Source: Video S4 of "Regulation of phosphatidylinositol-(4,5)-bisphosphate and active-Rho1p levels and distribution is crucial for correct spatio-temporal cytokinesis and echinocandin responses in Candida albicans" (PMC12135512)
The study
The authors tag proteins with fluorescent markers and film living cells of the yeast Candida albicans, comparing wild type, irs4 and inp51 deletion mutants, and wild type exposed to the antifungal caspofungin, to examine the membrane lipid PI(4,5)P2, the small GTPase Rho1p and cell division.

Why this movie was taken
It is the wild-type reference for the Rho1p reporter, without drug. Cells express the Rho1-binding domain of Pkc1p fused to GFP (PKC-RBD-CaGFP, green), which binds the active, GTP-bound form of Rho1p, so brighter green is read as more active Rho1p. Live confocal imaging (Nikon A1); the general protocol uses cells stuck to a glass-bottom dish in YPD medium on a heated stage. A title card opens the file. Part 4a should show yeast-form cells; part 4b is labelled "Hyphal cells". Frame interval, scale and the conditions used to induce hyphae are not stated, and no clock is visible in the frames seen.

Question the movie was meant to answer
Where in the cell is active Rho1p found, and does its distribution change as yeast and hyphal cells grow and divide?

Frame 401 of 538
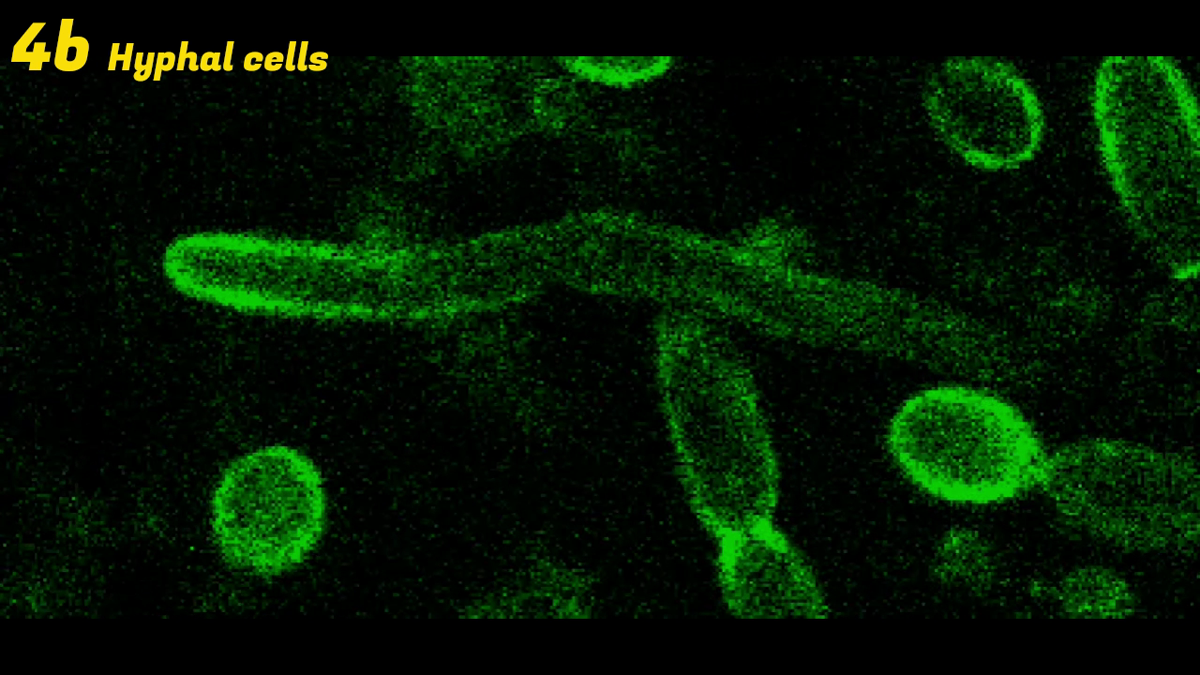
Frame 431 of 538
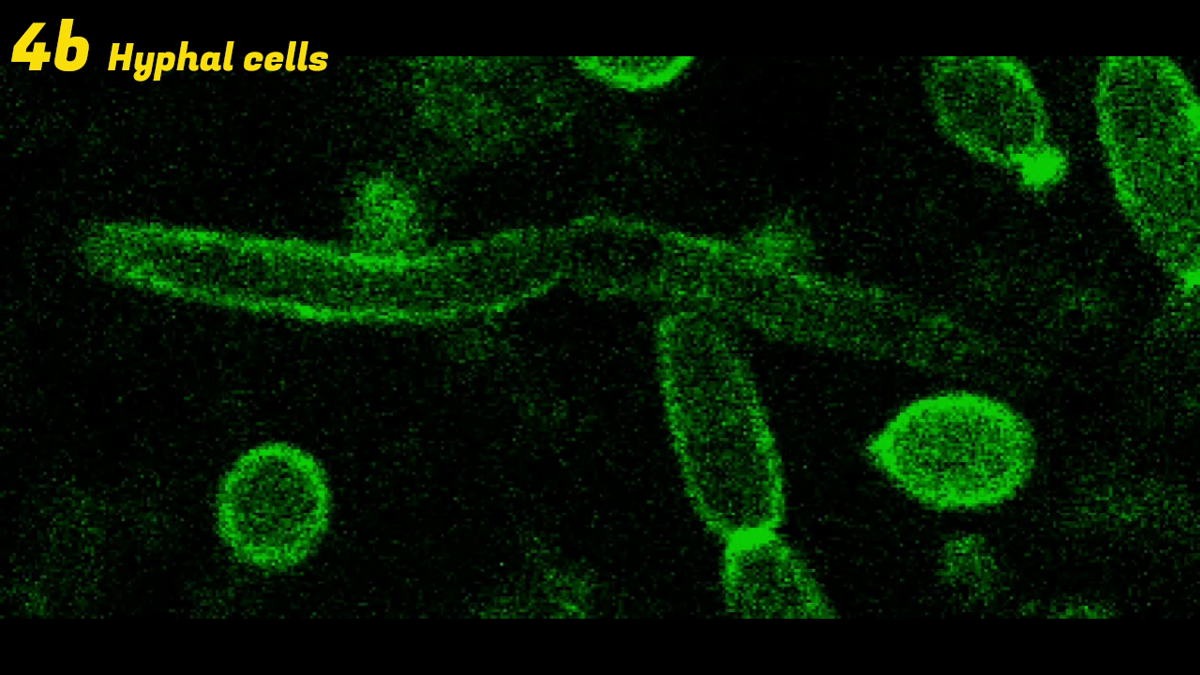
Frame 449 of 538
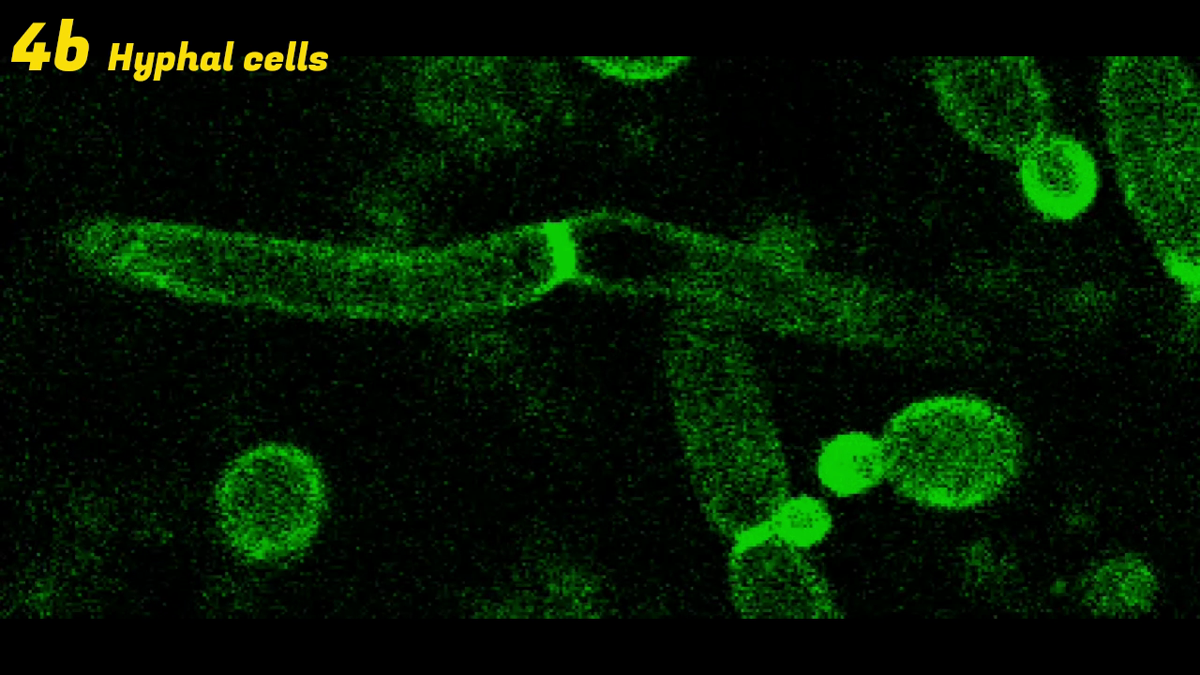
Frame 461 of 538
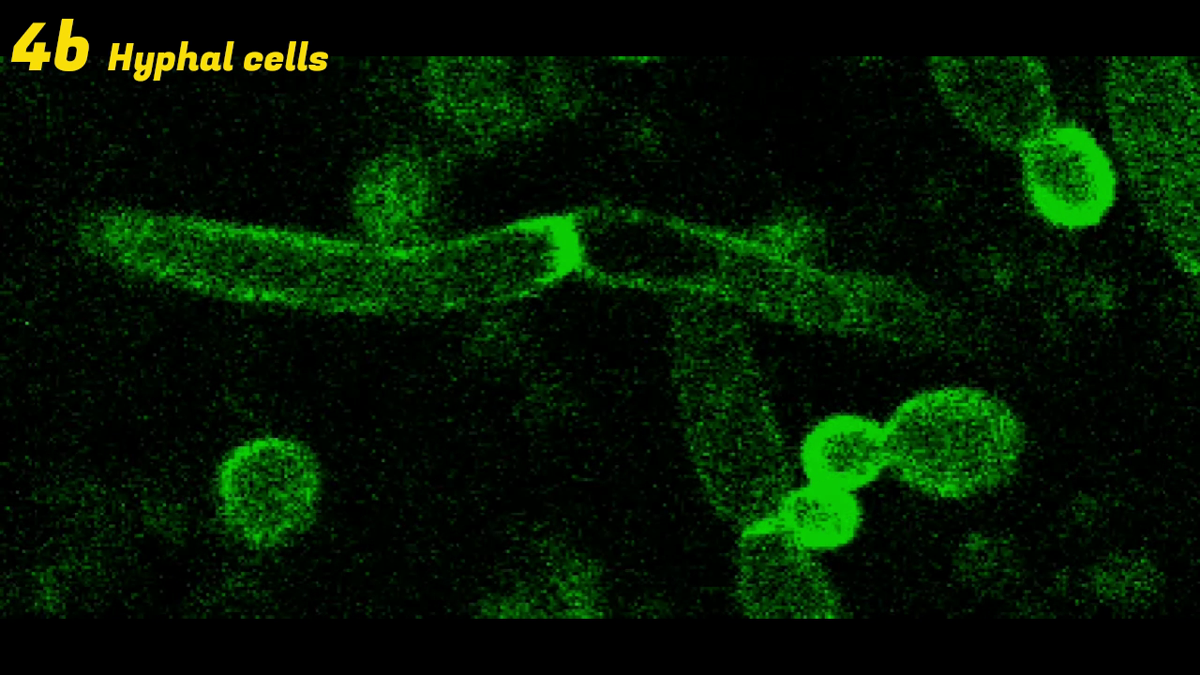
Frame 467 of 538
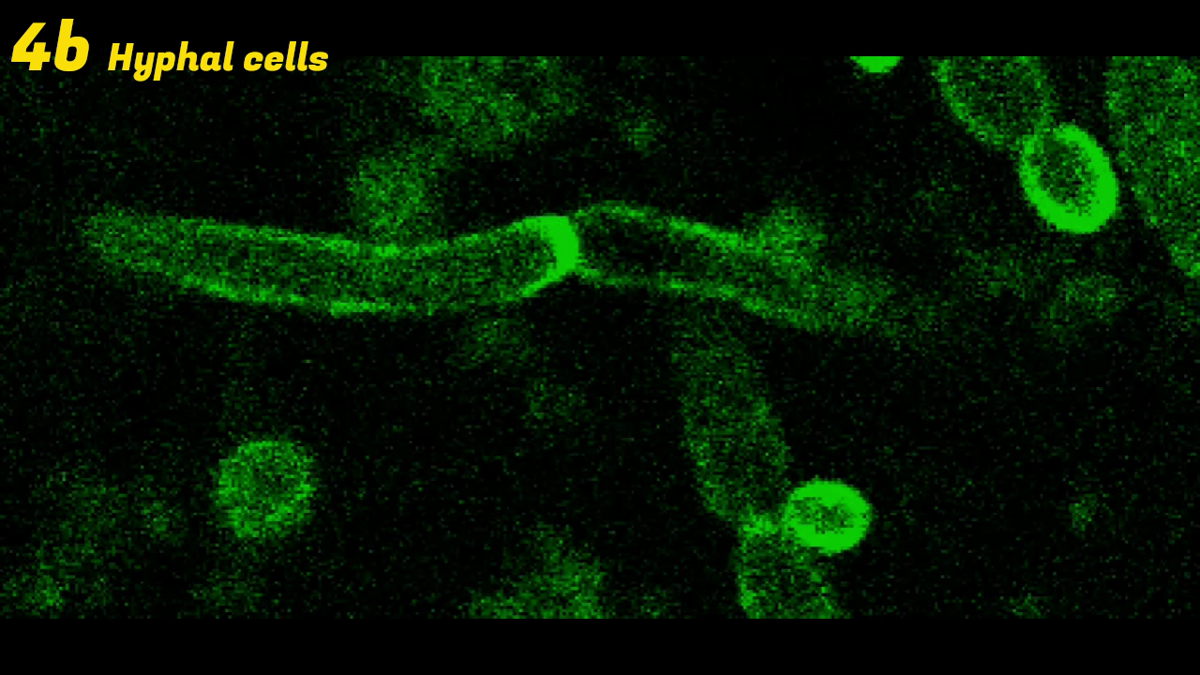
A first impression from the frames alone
A new bud emerges immediately beside a still-bright division band. Seen: the compact band is bright at 431. By 445 a probe-filled knob sits at one end of the bar and looks continuous with it. The bud enlarges while the band thins to a streak by 461. Known: in budding yeast, Rho1 maintained at the old division site helps prevent premature Cdc42 repolarisation there. Inference: C. albicans may tolerate a new polarity site next to an active or just-completed septum, or residual division-site Rho1p may seed the bud. Which cell bears the bud is unresolved.

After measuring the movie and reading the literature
Yeast buds beside a still-glowing division band
In one of seven dividing necks seen, a new Candida bud appeared right next to the band marking the recent division while that band was still bright; the place is ordinary for this yeast, and the cause was not tested.

What cannot be tested comes first. This is one plane and one colour, with the neck clipped by the display. Septum completion, Cdc42 activity, the owner of the bud and any cause are all unseen.

What is seen is one event among seven dividing necks in the file. A cell that has just divided must finish its septum and also choose where to bud next. Every acquired image is held for six video frames, so the reported span is six images. At the lower neck two spots at frame 401 become a bar at 407, and a small knob appears beside one end at 437, earlier than first reported. The bright neck area is then at its largest, 1122 pixels against 0 at 395, and falls to 400 by 461. An empty box stays dark. At 437 a dip separates bar and knob; they look continuous only in the next, saturated image. The knob becomes a full bud. A second bud that touches it belongs to another cell.

The position is ordinary. Three other buds formed beside necks: one in part 4a, one in a mutant next to a junction still carrying septin, and one in a wild-type Myo1 cell. Only the overlap with a saturated band is unusual. The 4a case is intermediate: its band faded, partly returned, and was about a third of its peak area when the daughter budded.

Leftover Rho1 as the seed of the bud is not favoured. The hyphal neck keeps its band for 16 images without a bud, and another cell buds at its far pole. Tolerance of a new site beside a recent septum fits, but it is not far from what axial budding already implies. Two apposed membranes cannot be excluded by brightness, because twice the side-membrane level reaches the clip; the falling neck-to-membrane ratio, at least 1.7 at 437 and 1.2 at 467, argues for extra probe early on.

The paper describes Rho1 at emerging buds and at the septum, falling afterwards; the passages read do not mention the overlap, and the figures opened do not show it with the Rho1 probe. In S. cerevisiae haploids the next bud is set beside the old site after separation, and Rho1-GTP gathers at the neck after ring contraction. I rate this a new case of a known kind, of low interest. Unsaturated z-stacks with septin, Cdc42 and septum labels over many divisions would settle it.

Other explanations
(1) The bar is only two apposed membranes after completed division, about 15%. For: side membranes read 79-141 at 401-461, so twice that reaches or exceeds the clip level, and brightness cannot exclude it. Against: the neck-to-membrane ratio falls from at least 1.7 at 437 to 1.2 at 467 although the membranes remain apposed. From about 467 on this reading is likely for the remaining streak. (2) Residual division-site Rho1 seeds the bud, about 5%. For: adjacency, continuity from 443, and in part 4a residual signal is also present when the daughter buds. Against: dip at first appearance; in 4a the residual signal is on the mother side while the daughter buds; hyphal neck with a band and no bud; bud at the far pole of another cell. No causal test exists. (3) Bud of another cell or plane projecting onto the neck, about 5%. For: single plane, focus shifts. Against: the knob arises at the neck and stays there for 17 images; the neighbour's bud is visibly separate at 443-449. (4) Frame-repeat or encoding artefact, rejected: distinct images show progressive growth.

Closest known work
Nearest: PMC3582507 (opened, passages). In S. cerevisiae Gps1 sustains Rho1 and blocks premature Cdc42 activation at the old division site; haploids place the next bud beside it after cell separation, and GFP-Rho1 stays at the neck until separation. Same: adjacent old and new sites, bud beside and not inside. Left as new: one C. albicans event where an active-Rho1 probe is still strong when the neighbouring bud starts before visible separation. PMC4038553 (opened, passages): S. cerevisiae Rho1-GTP accumulates at the neck after ring contraction and Rom2 repolarises to both sides before separation; accounts for a lasting band, nothing on a neighbouring bud in the passages read. PMC5797091 (opened, passages): C. albicans Int1 and septins at new bud sites and dividing necks; int1 sep7 mutants that fail ring contraction start a new bud; here the strain is wild type and the bar looks closed. PMC4881018 (opened, search words gave no match): Rsr1 and Sec15 in C. albicans bud-site selection, per its abstract. Reference 15 of the source was searched for and not found, so it is unchecked.

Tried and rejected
Rejected: frame repeats as the cause; the knob being the neighbour's bud; a simple rule that a lasting band yields a bud (hyphal neck). Inconclusive: owner of the bud from smoothed outlines; timing of band decline, owing to clipping. Measurements against a simple story: in part 4a the neck maximum falls from 239 at 233 to 116 at 245, before the daughter buds, but rises again to 190 at 257 and is 177-181 at 269-275 when the bud appears, with a bright area of 174-210 against 534 at its peak; so residual signal there is partial, not absent, and that box includes membranes of both cells. My earlier statement that the early bar was clearly brighter than two membranes was withdrawn: clipping forbids it. S5 gives no usable case. Movies S2, S6, S7 and S8 (mutant or drug-treated) were not opened.

